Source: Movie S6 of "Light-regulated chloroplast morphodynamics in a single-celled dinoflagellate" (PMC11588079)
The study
The authors expose this non-motile, crescent-shaped alga, which is enclosed in a stiff cell wall, to different light conditions and use live imaging to study how its chloroplast material is arranged and whether and how it responds to light.

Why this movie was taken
It follows one cell through a change of illumination. Blue light (470 ± 50 nm, 0.6 mW/cm² according to the methods) is applied to the whole cell and switched off after 14 min, leaving ambient dim red light. The signal is chlorophyll autofluorescence, with no added label (spinning-disk confocal, excitation 640 nm, emission 680-740 nm), so it shows chloroplast material only; the cell wall is not labelled. The red-to-yellow look-up table shows brightness, not separate markers. Single panel; probably a projection of a z-stack, though this is not stated. The printed clock runs from 0.0 to 119.0 min; the time step changes during the movie, so read the clock rather than counting frames. Scale bar 25 µm.

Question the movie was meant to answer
Does the arrangement of the chloroplast material change during blue light and after the switch to dim red light, and if so how, where and how fast?

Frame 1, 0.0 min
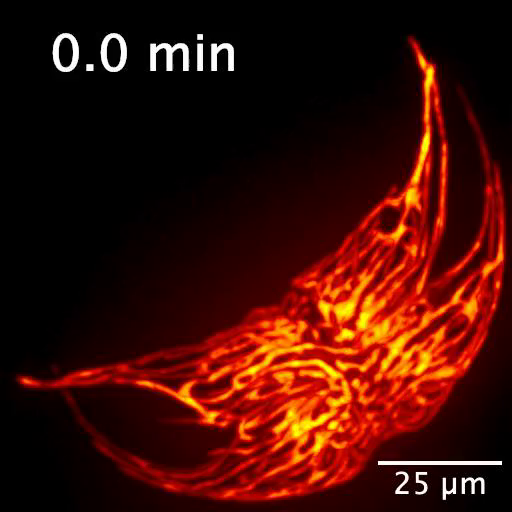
This single *Pyrocystis lunula* cell holds its chloroplast material as a branching network of strands, running from a dense central region out into both horns of the crescent. The stiff wall fixes the cell's outline, so any rearrangement has to happen inside it, by moving or deforming cytoplasm around what is probably a large vacuole in the unlabelled spaces between strands. In other work on this species, chloroplasts spread toward the periphery by day and gather near the centre at night, with the cytoskeleton implicated in the transport. Spreading exposes more pigment to dim light, whereas gathering lets chloroplasts shade one another and probably limits photodamage when light is excessive. The experiment asks whether blue light triggers such a retreat within minutes, and whether dim red light reverses it.

At this starting point the network is extended: thin strands reach almost to both tips and follow the convex edge, while thicker, meshed strands fill the middle. A chlorophyll-poor pocket on the concave side of the centre may hold the nucleus, but nothing here labels it. Because chlorophyll fluorescence also varies with photosynthetic quenching, the position of the strands will be better evidence of movement than their brightness.

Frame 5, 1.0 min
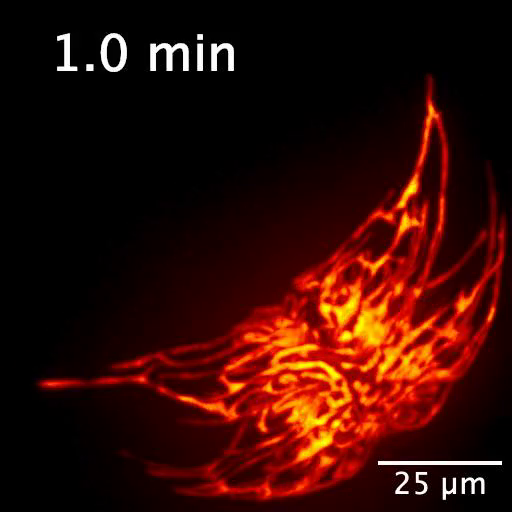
The chloroplast network has begun pulling back from both horns toward the cell centre, with almost no movement in the first 0.2 min and faster retreat afterwards. The branch point near the upper horn's tip travels roughly 8 µm inward with its two strands still joined, so this is displacement, not fluorescence quenching at the tips. The other horn's main tip retreats only about 4 µm, while the visible ends of the thin strands along the convex edge withdraw much further, some 15 to 20 µm.

The strands mostly stay connected: bright junctions slide inward and the gaps between them stretch. Meanwhile the curved strands at the centre barely move, and chlorophyll becomes more densely packed beside them. This looks like a reticulum contracting toward a fixed hub rather than separate chloroplasts migrating independently. The pull is probably cytoskeletal, perhaps actomyosin, but no motor or filament is labelled. The timing fits a fast blue-light response, though without a pre-illumination baseline the movie alone cannot prove the trigger.

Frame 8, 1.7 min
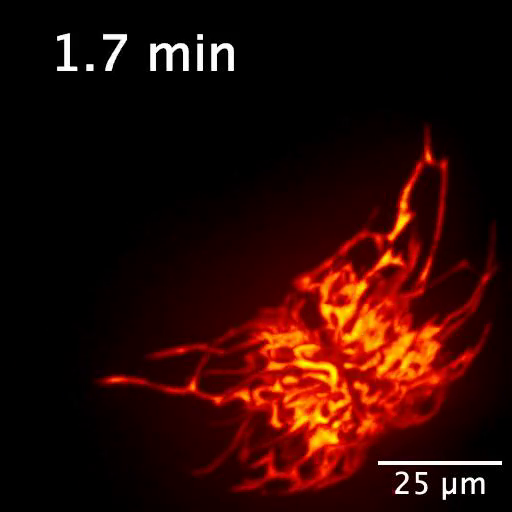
The retreat toward the cell centre is now in full swing, and the horn that lagged has caught up. Its tip withdraws about 12 µm in 0.7 min (roughly 17 µm/min), speeding up as it goes, while the branch point in the other horn moves about 10 µm and begins to slow. The two arms therefore contract on slightly different schedules, even though the whole cell is lit.

Displacement falls off inward: in the upper horn the bright junctions move about 7 µm, while the dense loop at its base hardly shifts. The strand between branch point and upper junction shortens, so the gaps are no longer stretching as described earlier. This graded shortening fits contraction distributed along the network better than a pull at the tips alone.

Several retracting strands bend, and the central arcs, previously smooth, become more folded, probably as incoming chloroplast material packs against a hub that stays put. Strands remain largely joined, which probably keeps this compaction reversible.

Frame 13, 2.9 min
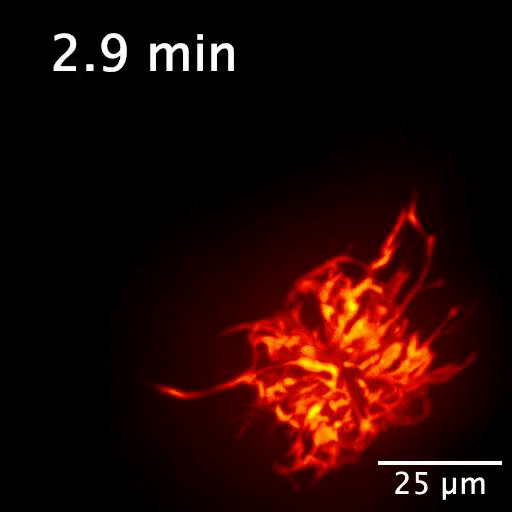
The chloroplast network is still contracting, but the lagging horn is already slowing. Its tip first retreats at roughly 15 µm/min, then drops to about 6 µm/min after clock 2.2 min. The other horn's branch point keeps a steadier pace, about 13 µm in all. Neither slows because it has reached the centre, so resistance from packed material or weaker pulling are both possible.

In the lagging horn, tip and junction move similar distances, about 11-12 µm each, but not in step. Up to 2.2 min the tip comes in faster than the junction and the strand between them buckles into a bow; afterwards the junction moves faster and the strand partly straightens, keeping roughly its length. Shortening there is therefore mostly proximal, which qualifies the earlier idea of contraction spread along the network. A bowed strand is slack or compressed, so a taut strand reeling the tip in from the centre cannot be the whole story; force probably also acts along the strand or through the cytoplasm around it.

The cross-strand in this horn becomes the edge of the compact mass as its mesh folds in, and the convex-edge strands also withdraw. Around the stationary hub, chloroplast material now forms radial lobes separated by chlorophyll-poor clefts. Such packing should increase self-shading, though photoprotection is not measured here.

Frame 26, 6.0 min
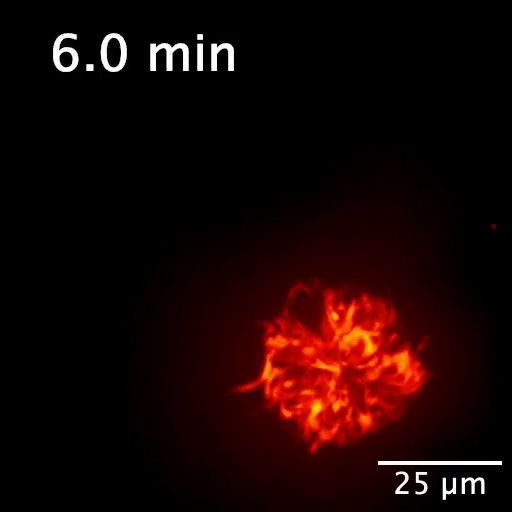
The chloroplast network completes most of its collapse here, packing into a compact rosette roughly 35 µm across, and retreat is nearly over by 5-6 min although blue light should still be on. The lagging horn's slowdown was temporary: its tip picks up again to about 7-9 µm/min from 3.4 min, then almost stops after 5.1 min, leaving a stub several µm long. The upper horn's loop folds into the rosette without visibly breaking.

Contraction in the lagging horn has changed character. Its tip moves about 16 µm but the junction only about 3 µm, so the exposed strand itself now shortens or reels in, probably adding to the thickened chloroplast band at the margin.

Clefts and lobes persist around the stationary hub, so packing may be what stops further retreat, or the pull is relaxing. Chlorophyll signal dims despite the compaction; quenching, self-shading or bleaching could each explain this.

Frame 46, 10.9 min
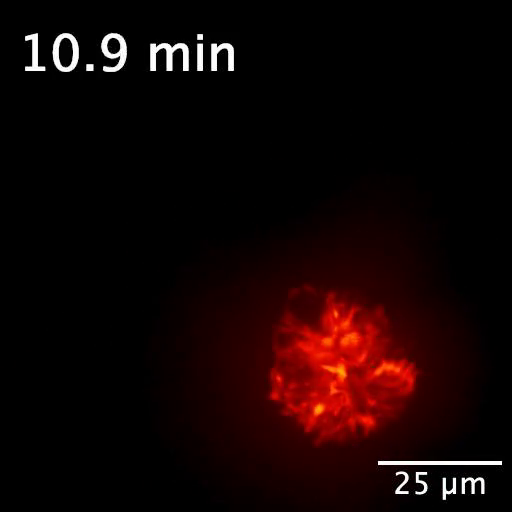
The chloroplast network finishes clearing the horns, then tightens only slowly while blue light should still be on. The lagging horn's stub, described earlier as almost stopped, withdraws again at about 4-5 µm/min and merges with the rosette margin by 7.7 min; a small spike on the opposite margin also disappears. After that the whole rosette creeps inward, shrinking from roughly 33-35 to 30-33 µm across. Packing at 6 min was therefore not an absolute limit, and contraction probably continues against growing resistance. Nothing re-extends, so the cell does not visibly adapt to the light in this interval.

The hub and lobes stay in place, and the thin loop on the upper-horn side persists, leaving a chlorophyll-poor space that is not squeezed shut. Fluorescence keeps falling, but unevenly: the large patch beside the hub fades and divides while a spot in a peripheral lobe stays bright. Uniform bleaching alone fits this poorly; local rearrangement, quenching and shading could contribute.

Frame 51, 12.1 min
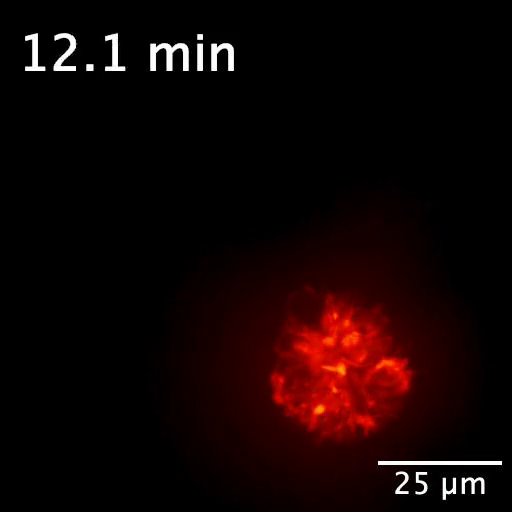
The chloroplast rosette is close to a compact steady state, with only slow, local tightening while blue light should still be on. The lobe on the flank away from the formerly lagging horn draws in by about 0.5-1 µm over the 1.2 min. That is below 1 µm/min, against about 17 µm/min at peak retreat. The margin facing the formerly lagging horn shifts by less than half a micrometre, and the central bright bar and the spot in the peripheral lobe hold their positions. The remaining contraction is therefore uneven around the hub, probably strands folding within lobes rather than long-range transport.

The thin loop on the upper-horn side grows fainter, but its tip stays in place, so this is loss of signal or thinning, not retraction. A small bright patch just below the central bar also shrinks without travelling. Nothing re-extends, so the compact state is held through this interval; whether holding it needs continued light or active pulling cannot be told before the switch-off.

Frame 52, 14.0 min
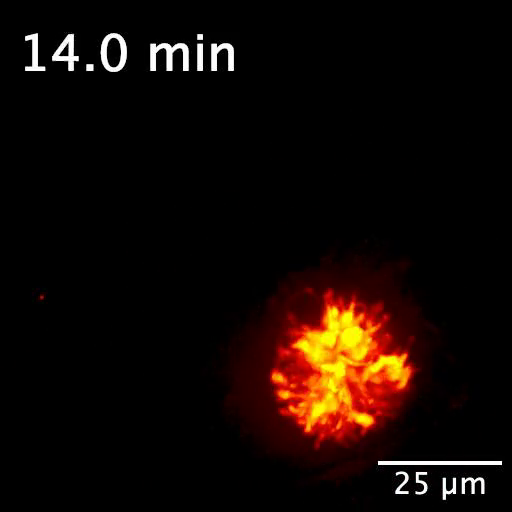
The chloroplast rosette stays compact as the blue light reaches its scheduled switch-off, with no strand yet re-entering either horn. The central bar, the thin loop's tip on the upper-horn side and the lobe on the opposite flank hold their places, and the rosette remains about 28-31 µm across. The slow tightening has therefore nearly stopped, and relaxation has not visibly begun.

Chlorophyll signal about doubles across the middle of the rosette, far too fast for new pigment and without added packing. At the same step the haze farther out almost vanishes and the clock interval lengthens, so most of the jump is probably a change of recording or contrast settings. Release of non-photochemical quenching as blue light ends could add to it, since this can relax within seconds to minutes in other algae, but the signal here can neither show nor exclude it.

Strands at the margin now look like separate radial fingers rather than a continuous band, but the stronger contrast may simply reveal this arrangement.

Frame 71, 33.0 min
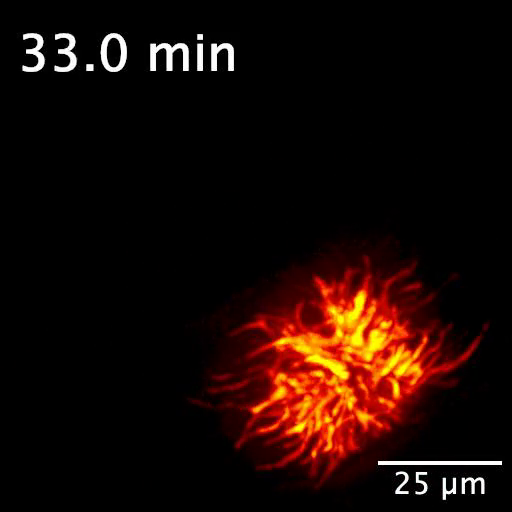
The chloroplast network is re-expanding after the switch to dim red light, so the compact state is reversible in this cell. Re-extension is slow. The rosette loosens by only a few µm up to 20 min, then fingers lengthen on most sides. The longest on one flank advances about 1 µm/min from 20 to 33 min, versus about 17 µm/min at peak retreat. The network's long axis grows from about 30 to 60 µm, but the distal horns remain empty.

The hub stays in place while bright patches around it elongate and separate into strands, so packed material is unfolding. Outer strands advance as many separate, mostly radial fingers, rather than as the joined mesh that retreated, supporting the earlier impression of fingers. The area covered by chloroplast material grows from the first minutes after the switch and at a nearly steady rate, roughly 20-25 µm²/min, while the longest fingers speed up after 20 min. Elastic recoil alone should start fast and decay, so this suggests active outward transport, probably along cytoskeletal tracks, or gradually fading contractility. Spreading should reduce self-shading, though whether red light itself drives it remains untested.

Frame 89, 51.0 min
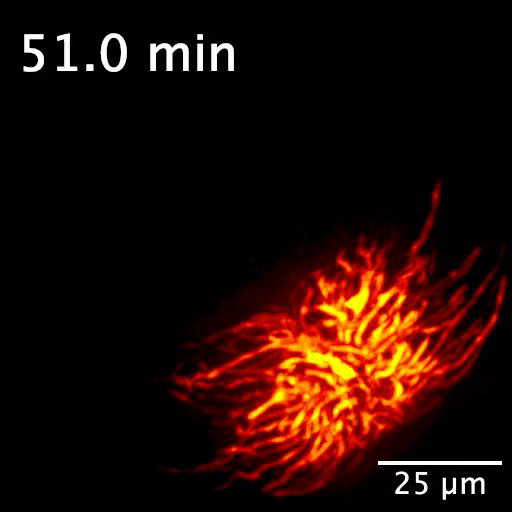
The chloroplast network keeps spreading, and its strands now align with the cell's long axis, entering the proximal part of the upper horn and reaching further toward the other. The span grows from about 60 to 75-80 µm, while the margins facing the convex and concave walls advance much less. The mostly radial fingers are therefore becoming two opposed bundles, probably because the wall and the available cytoplasmic paths steer them.

Strands advance on separate schedules. The leading one in the upper horn gains roughly 16 µm, peaking near 1.5 µm/min around 39-45 min, nearly pausing for a minute or two, and then averaging about 0.8-1. A neighbour along the convex edge runs at about 1 µm/min until 39 min, then slows and bends along the wall. Such staggering weakens the idea of uniformly fading contractility and favours local transport, though no track is labelled.

The leading strand thins near its base, so it may be drawn out from its tip. Around the stationary hub, packed arcs resolve into distinct strands, but the centre stays dense, so redistribution is incomplete.

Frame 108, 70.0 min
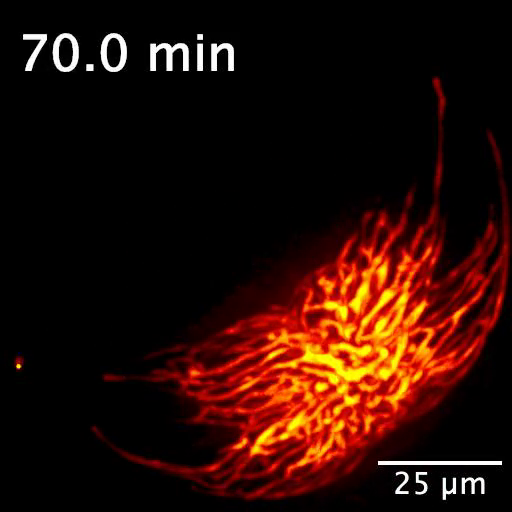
The chloroplast network now sends thin leading strands well into both horns, taking its span from about 80 to 100 µm while the dense centre stays put. The leading strand in the upper horn advances about 20 µm, speeding from roughly 0.8-1 to about 1.5 µm/min, so its earlier slowdown was only temporary. The leading convex-edge strand in the other horn also accelerates, from about 0.5 to 1.4 µm/min after 61 min. Such late acceleration again argues against passive recoil and probably reflects active transport of the tips.

Material also travels ahead of the continuous strands. In the lagging horn an isolated chlorophyll spot appears near the far end at about 54-56 min. A faint fragment then runs outward from near the central strand's tip, at roughly 3 µm/min, and joins the spot at about 62-66 min; the spot slowly brightens. Chloroplast pieces, or parts of a strand too thin to see between them, are therefore probably carried along a path that already reaches the horn's end.

Single strands lead and bundles follow, with convex-edge strands curving along the wall, as if using cortical tracks. Behind them, some strands meet in forks and closed loops, suggesting the joined mesh is re-forming, though overlap in projection could mimic this. At the hub, bright bars split into narrower strands.

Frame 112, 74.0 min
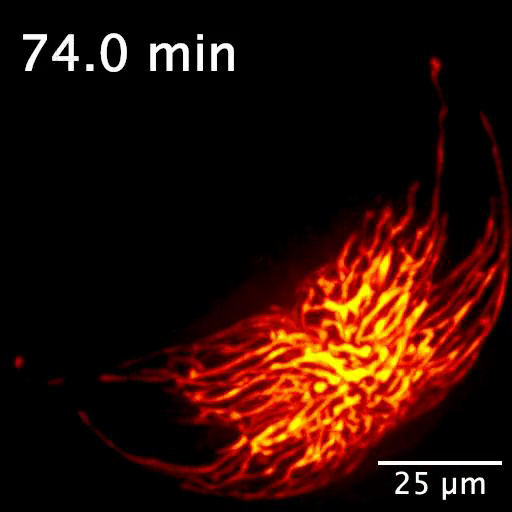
The chloroplast network keeps refilling both horns under dim red light, but this is steady extension at its leading strands rather than renewed acceleration. The upper horn's leading tip advances about 4 µm (roughly 0.9-1 µm/min, against a recent peak near 1.5), and the convex-edge tips in both horns gain about 4 µm each. In the upper horn, the tip moves outward while the kink behind it stays put or slips slightly back, so the strand lengthens mostly beyond the kink. This fits pulling at or near the tip, which also swells into a small bulb, better than pushing from the hub.

In the lagging horn, a short chlorophyll-bearing segment appears between the central strand's tip and the isolated spot, on the route the earlier fragment took. It is probably more material on its way out, or part of a strand partly too faint to see. The spot persists; its bright core at 70.0 min lasted a single frame and was noise, but the slow rise of the spot itself is real.

The hub barely shifts; beside it, two bright bars now appear joined, through fusion or overlap in projection.

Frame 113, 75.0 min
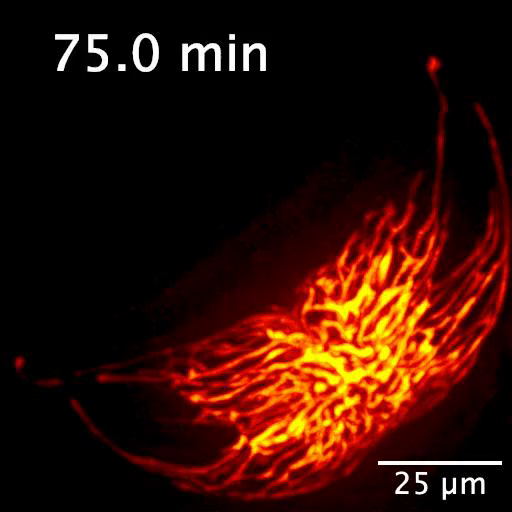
The chloroplast network keeps refilling the horns strand by strand. The convex-edge tips appear to advance about 2-3 µm in 1 min in both horns, against roughly 1 µm/min before, while the upper horn's bulbed tip and the hub barely move. At this step, however, faint and bright parts of the cell, and the haze around the network, all gain a similar fixed amount of signal, as when recording settings change. Part of the spurt is therefore probably faint ends becoming detectable, and it is weak evidence for a burst of transport. The unequal progress of neighbouring strands still fits local transport, probably along cortical paths, better than pressure from the centre.

In the lagging horn, the short segment lengthens toward the isolated spot, and a faint curved link now nearly joins them. This favours a continuous thin strand, whether newly filled or previously too faint to see. A second faint strand beside the central one appears about 10 µm longer, too much for transport at the rates seen during this recovery, so chlorophyll-bearing material was probably already there below detection.

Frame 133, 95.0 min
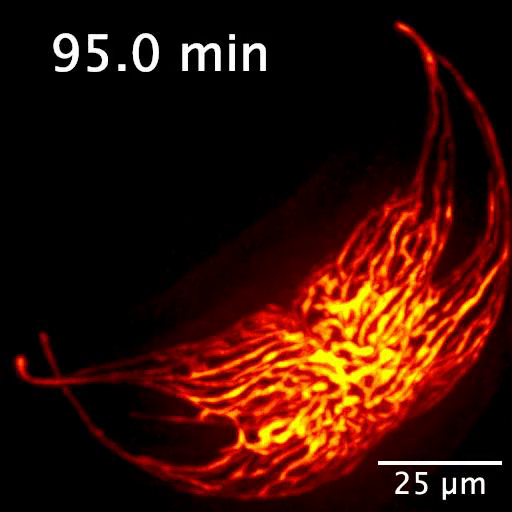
The chloroplast network finishes refilling the horns here, then shifts from advancing to consolidating. The upper horn's leading tip moves about 6-7 µm by 82 min (about 1 µm/min), then slows to about 0.2 µm/min after 85 min, probably because it nears the horn's end. The bulb that capped this strand does not go with it: it moves only 1-2 µm and stays behind as a bright knot while a thinner tip grows on past it. The bulb is therefore not itself what pulls the strand out, and may be material piling up at a fixed point.

Following strands keep coming: one covers roughly 9 µm from 78 to 82 min, among the fastest strand outgrowth so far, and then meets the leader between its kink and the knot. The convex-edge strand converges there by about 88 min. Strands may be fusing or merely sharing a narrow cytoplasmic path.

In the lagging horn, the gap closes between about 78 and 82 min, confirming that the isolated spot caps a continuous strand. Its end barely moves while the strand brightens, suggesting added chloroplast material. The convex-edge strand crosses it in projection and continues at about 0.7 µm/min, so not all meetings are junctions.

At the upper horn's base, a packed bar unfolds into narrow strands, but the centre stays dense. Regaining reach takes over an hour, against minutes for collapse.

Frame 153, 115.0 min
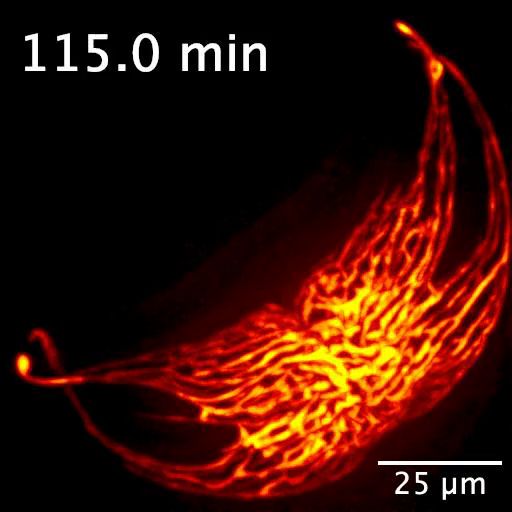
The chloroplast network has stopped gaining reach and is now filling in the strands it has already laid out. Both horn tips hold their places while chlorophyll signal builds up at fixed spots: the lagging horn's tip rounds into a bright bulb, and the upper horn's junction swells into a knob by about 102 min that ends as a small ring. Chloroplast material is probably still being delivered to ends that have nowhere left to go, though coiling of a strand or local fluorescence recovery could look similar. The knob settles about 2-3 µm behind the earlier bright kink, so the strands there may be slipping or merging.

The lagging horn's convex-edge strand advances only another 3 µm or so, curling into a hook, as if steered by the wall at the horn's end.

Around the hub, broad bright bars open into narrower strands with clearer gaps, and the arch between two lobes facing the lagging horn loses its outline. Redistribution therefore continues inside after the edges stop, reducing self-shading where packing was densest.

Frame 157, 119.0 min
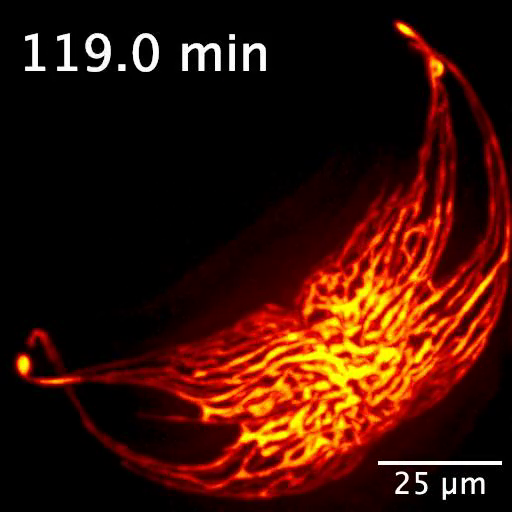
The chloroplast network is close to a steady extended state, with only small local rearrangements left. The tips in both horns hold within about 1 µm; the one that still moves is the convex-edge strand in the lagging horn, whose hooked end curls on by about 1 µm (roughly 0.3 µm/min) toward the bulb. Strands inside still remodel. In the mesh between hub and lagging horn, strands around a small gap gather into a rounded patch, and the loop at the upper horn's base becomes rounder. The hub's main bars persist, so this is probably short-range sliding or folding of strands, though depth changes within a projection could look similar.

The dense centre and the cleft on the concave side also persist, which suggests the extended state keeps an organised hub rather than spreading evenly. About 105 min after switch-off, the network has regained its reach into both horns, but not necessarily its exact original layout. Collapse and recovery therefore differ strongly in speed, perhaps because they use different mechanisms. One cell without a dark control cannot show whether red light drives recovery.

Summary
This *Pyrocystis lunula* cell keeps its chloroplast material in a deformable network around a stationary hub, so it can rearrange its pigment without changing its walled outline. At 0.0 min the network spans about 105 µm, into both horns. During scheduled blue light it retracts as a largely joined mesh, at up to about 17 µm/min near 1-2 min, with some strands buckling. It forms a lobed rosette about 35 µm across by 6 min, clears the horns by about 8 min, and tightens slowly until 14 min. After the switch to dim red light its covered area grows steadily from the start, but its edge moves only a few µm by 20 min. Separate fingers then extend, mostly at 0.5-1.6 µm/min, and align with the horns, while at 56-62 min a faint fragment runs ahead into the lagging horn at roughly 3 µm/min. Reach is regained by about 85-95 min, after which strands brighten and the packed centre opens. Brightness jumps at 14.0 and 75.0 min probably come largely from recording or contrast changes. Cytoskeletal contraction and later outward transport are plausible but unlabelled. Compaction probably increases self-shading, and spreading probably improves light capture in dim light.

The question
The movie answers the descriptive question clearly. Chloroplast material retreats from both horns to the centre within minutes (0.0 to 6.0 min), then stays compact to 14.0 min. It returns slowly, first as fingers around the hub (33.0 min), then as strands along both horns (74.0 min), reaching a nearly steady extended state by 119.0 min. Recovery takes roughly ten times longer than collapse. The movie answers the causal question only partly: the timing fits the light schedule, but this is one cell with no pre-illumination baseline and no dark control. Movie S3 of the same paper supplies such a baseline for another cell, with white rather than blue light: its network stays extended through 15 min of red light, collapses once the light comes on, and spreads again within minutes of its removal. That makes light the likely trigger of collapse. Red light may drive recovery, or merely permit it once the stronger light ends.

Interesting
1. The recovered network resembles the original: the upper-horn meeting point, convex-edge strands and pockets between them reappear near their old places (0.0, 119.0 min). Cytoplasmic strands may persist through collapse and guide the return. In S3, transmitted light shows pale strands and loops still stretched across the emptied horns while the chloroplast mass is compact. Moderate to high confidence that strands persist in this species, moderate that they guide return here. Test: label actin, microtubules and membranes through repeated cycles.

2. The network retreats joined but returns as apparently free-ended fingers, which later meet, and a fragment travels ahead of the visible strands to a spot at the horn's end (56-66 min). Connections may break and re-form, or thin bridges may fall below detection. Low to moderate confidence. Test: photobleach one strand to probe continuity, and use electron tomography at several stages.

3. Leading tips speed up well after the switch-off, neighbouring strands run on different schedules, and bulbs form at fixed places in both horns, one of them outgrown by a thinner tip. This suggests active, local transport along paths with continued delivery, rather than elastic recoil. Moderate confidence in the kinetics, low in the mechanism. Test: apply actin, myosin or microtubule inhibitors separately during collapse and recovery, and cut strands by laser to measure tension.

